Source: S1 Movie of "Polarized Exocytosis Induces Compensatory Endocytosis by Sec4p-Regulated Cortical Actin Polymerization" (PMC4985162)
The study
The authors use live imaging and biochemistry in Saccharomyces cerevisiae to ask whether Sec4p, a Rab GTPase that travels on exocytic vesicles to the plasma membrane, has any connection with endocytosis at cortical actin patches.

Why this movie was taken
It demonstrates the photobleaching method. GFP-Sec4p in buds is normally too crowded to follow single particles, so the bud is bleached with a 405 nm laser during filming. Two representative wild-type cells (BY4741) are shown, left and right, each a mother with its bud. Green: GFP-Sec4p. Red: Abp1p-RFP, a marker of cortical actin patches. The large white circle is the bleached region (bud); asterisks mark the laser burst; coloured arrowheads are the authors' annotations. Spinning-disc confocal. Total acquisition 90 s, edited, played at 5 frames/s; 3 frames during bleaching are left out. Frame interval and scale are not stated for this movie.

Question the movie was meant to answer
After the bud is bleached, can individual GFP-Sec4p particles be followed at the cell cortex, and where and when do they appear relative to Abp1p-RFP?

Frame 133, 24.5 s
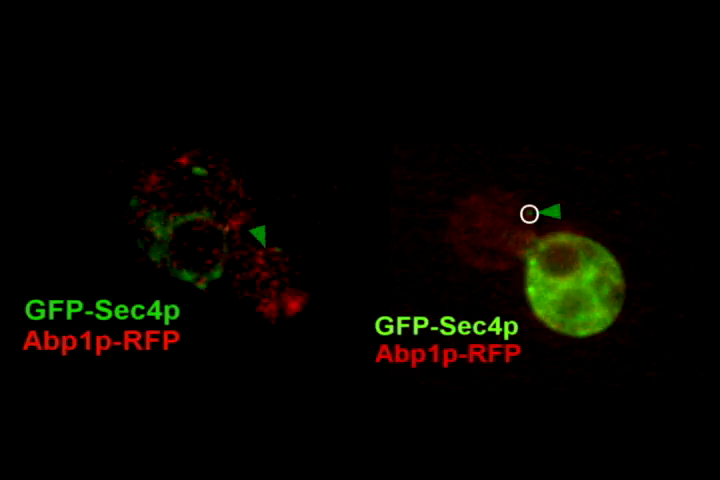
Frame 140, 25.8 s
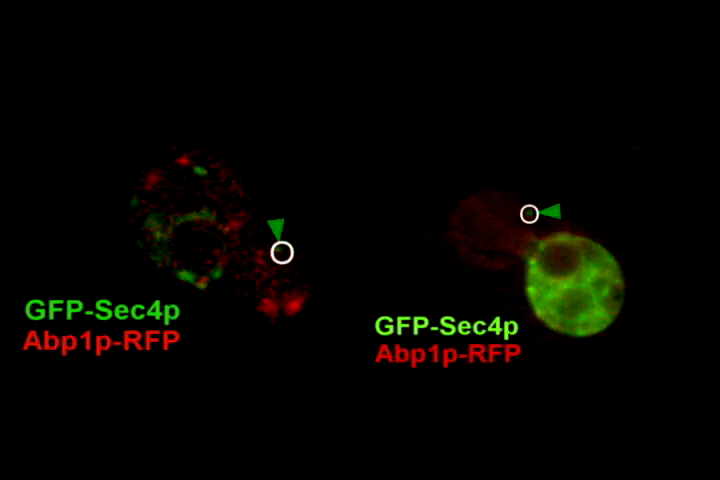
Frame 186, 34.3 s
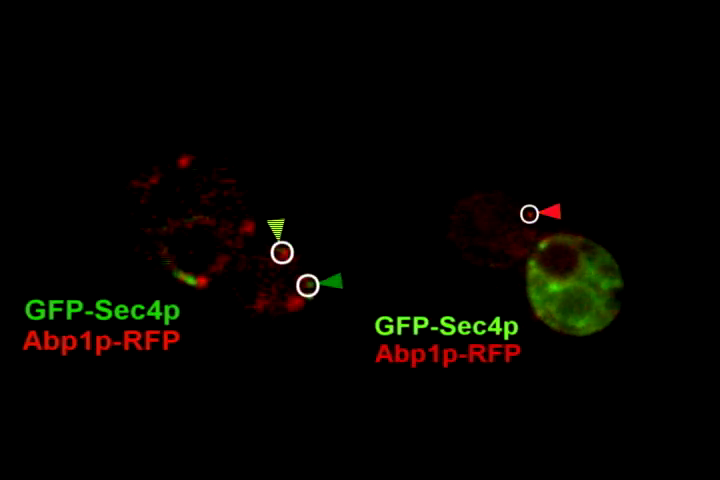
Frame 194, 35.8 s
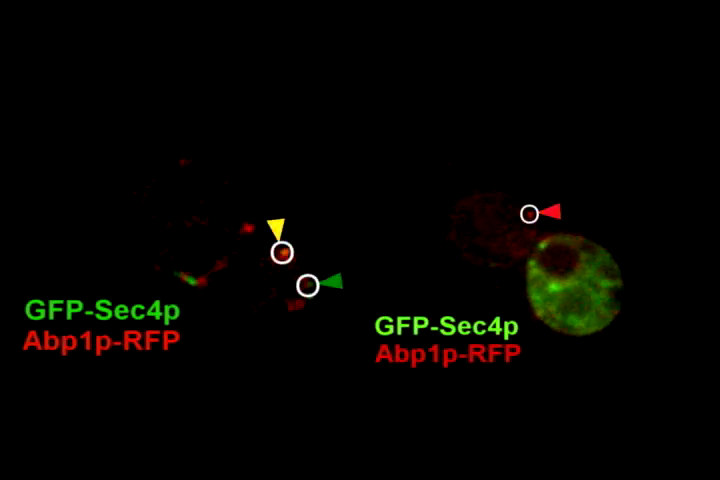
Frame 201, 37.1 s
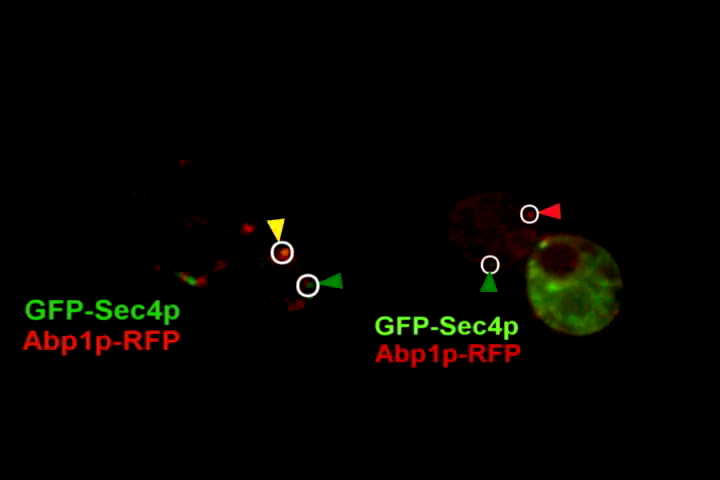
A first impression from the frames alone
Sec4p waits for a variable time, but its overlap with Abp1p is short and fairly constant. Sec4p sits alone for about 7-12 s at four sites and about 24 s at the flank site, but once Abp1p arrives it is lost within roughly 3-6 s at all five. From other work, early endocytic coat proteins such as Ede1p stay for variable times, and the actin phase that follows is more regular. Sec4p here looks like a component of that variable early stage, timed out by actin, rather than a single vesicle on a fixed tethering clock. With five chosen sites and about 1.3 s sampling, this is a pattern to test.

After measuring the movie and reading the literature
Sec4p overlap with actin not shown steadier
In this yeast movie the vesicle protein Sec4p sits about 9-11 s at four of five marked spots, and about 24 s at one doubtful spot, before actin arrives; with nine marked events in two movies, its short overlap with actin is not shown to be more regular than that wait.

The first reader proposed that Sec4p waits at the bud cortex for a variable time but overlaps with actin-marking Abp1p for a short, fairly constant time, as if Sec4p belonged to the irregular early stage of endocytosis. The tests this needs (unselected events, subsecond raw data, exocyst and Ede1p markers) could not be run here.

What is seen: in 5 of 5 marked sites in S1 and 4 of 4 in S4, the authors' arrows go from Sec4p to overlap to Abp1p. Pixels agree less fully: in S4 site b red matches green from the start. The quoted S1 times are right: waits 9.1, 8.9, 11.3, 8.7 and 24.4 s; overlaps 3.9, 5.4, 2.8, 2.8 and 2.8 s.

The contrast in regularity is not established. All five S1 sites favour it (CV 0.54 v 0.32), and in seconds the wait is more spread in both movies. But relative spread does not differ in S1 (p=0.82) or pooled over nine events (p=0.69). Without the flank site the wait is the steadier (0.13 v 0.33), as in S4 (0.24 v 0.36). That reversal depends on starting the upper site at its circle; started when its arrow first follows the moving particle, its wait is about 19 s. Nine chosen events cannot settle this.

The flank site is weak ground. Its green spot nearly vanishes by frame 250 and returns at a display change at 256, with a second green spot nearby. Successive vesicles at a tethering hot-spot are possible, untested.

Short overlap is partly built in: 2.8 s is two image steps, thresholds move it between about 3 and 11 s, and only whole, non-crossing particles were kept. In 3 of 3 right-bud sites the red spot drops as its circle is removed, yet red did not brighten when circles appeared and one spot preceded its circle, so local processing is not shown. Kymographs in Fig 1C show overlaps nearer 11-14 s by eye.

The interpretation is not supported. The paper places Sec4p after Sla1p and Las17p, and in growing buds Ede1 itself is regular (CV 23%), the variable stage being in mothers.

What survives is the paper's own statement that Sec4p disappears just after Abp1p arrives. Whether actin causes the loss, or fusion nearby ends it, is untested. The claim extends no further than nine marked events in three wild-type cells.

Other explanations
Not mutually exclusive.
1) Sec4p as a component of the variable early (Ede1p-like) stage: about 5%. For: Sec4p is lost soon after Abp1p at marked sites. Against: the paper places Sec4p after Sla1p and Las17p; in polarised buds Ede1 itself is regular (31.7 +/- 6.9 s, CV 23%), the variable stage being in mothers. Untested here: no early marker was filmed.
2) Vesicle tethering and fusion beside a patch sets the Sec4p dwell: about 40%. For: tethering lasts about 5 s in fast imaging, 15-18 s in slower haploid GFP-Sec4 work, attributed to slow imaging and hot-spots. Against: Sla1p-RFP co-localized four times more often with Sec4p than with Sec5p. Untested here: no exocyst marker.
3) Abp1p or actin causes Sec4p loss: about 25%. For: order at 5 of 5 and 4 of 4 arrowed events. Against: these events were chosen; S4 site b keeps Sec4p with equal red throughout; Fig 1C overlaps run about 11-14 s by eye. Cause untested.
4) Local processing of circles in the right cell: about 20%. For and against as listed under DISPLAY; authors circling patches only while visible explains much of it.
5) The first reader's contrast is real and this sample is too small: about 20%. For: absolute spread and S1 threshold CVs. Against: S4 and the no-flank sets.

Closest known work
Nearest: PMC4985162 (source, opened): same cells, same order, same prompt Sec4p loss after Abp1p. Left as new would be only the comparison of wait and overlap spread, which this data does not establish.
PMC9671497 (opened in passages): GFP-Sec4 tethering about 5 s; 15-18 s values attributed to slow imaging and sequential hot-spots; GFP-Sec4 without an untagged copy lengthens tethering. Differs: no Abp1p alignment in what I read.
PMC11451990 (opened in passages): early proteins variable in mothers, regular in buds (Ede1 CV 48% v 23%); Sla1 and Myo5 regular. Differs: no Sec4p in the passages returned.
PMC4833314 (abstract only): separate tracking of exocytic and endocytic events in fission yeast.

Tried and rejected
Intensity thresholds at 25/35/50% of peak: results depended on threshold, and the measure failed at S4 sites a and b (negative overlap at b), so S4 times rest on arrows. Wait and overlap are not correlated (Spearman -0.24, p=0.54, n=9). Local painting of circles, tested against control discs: mixed, not proven. An unselected survey was not attempted because S1 display clips most of the bud. Absolute spread was tabulated but not tested.

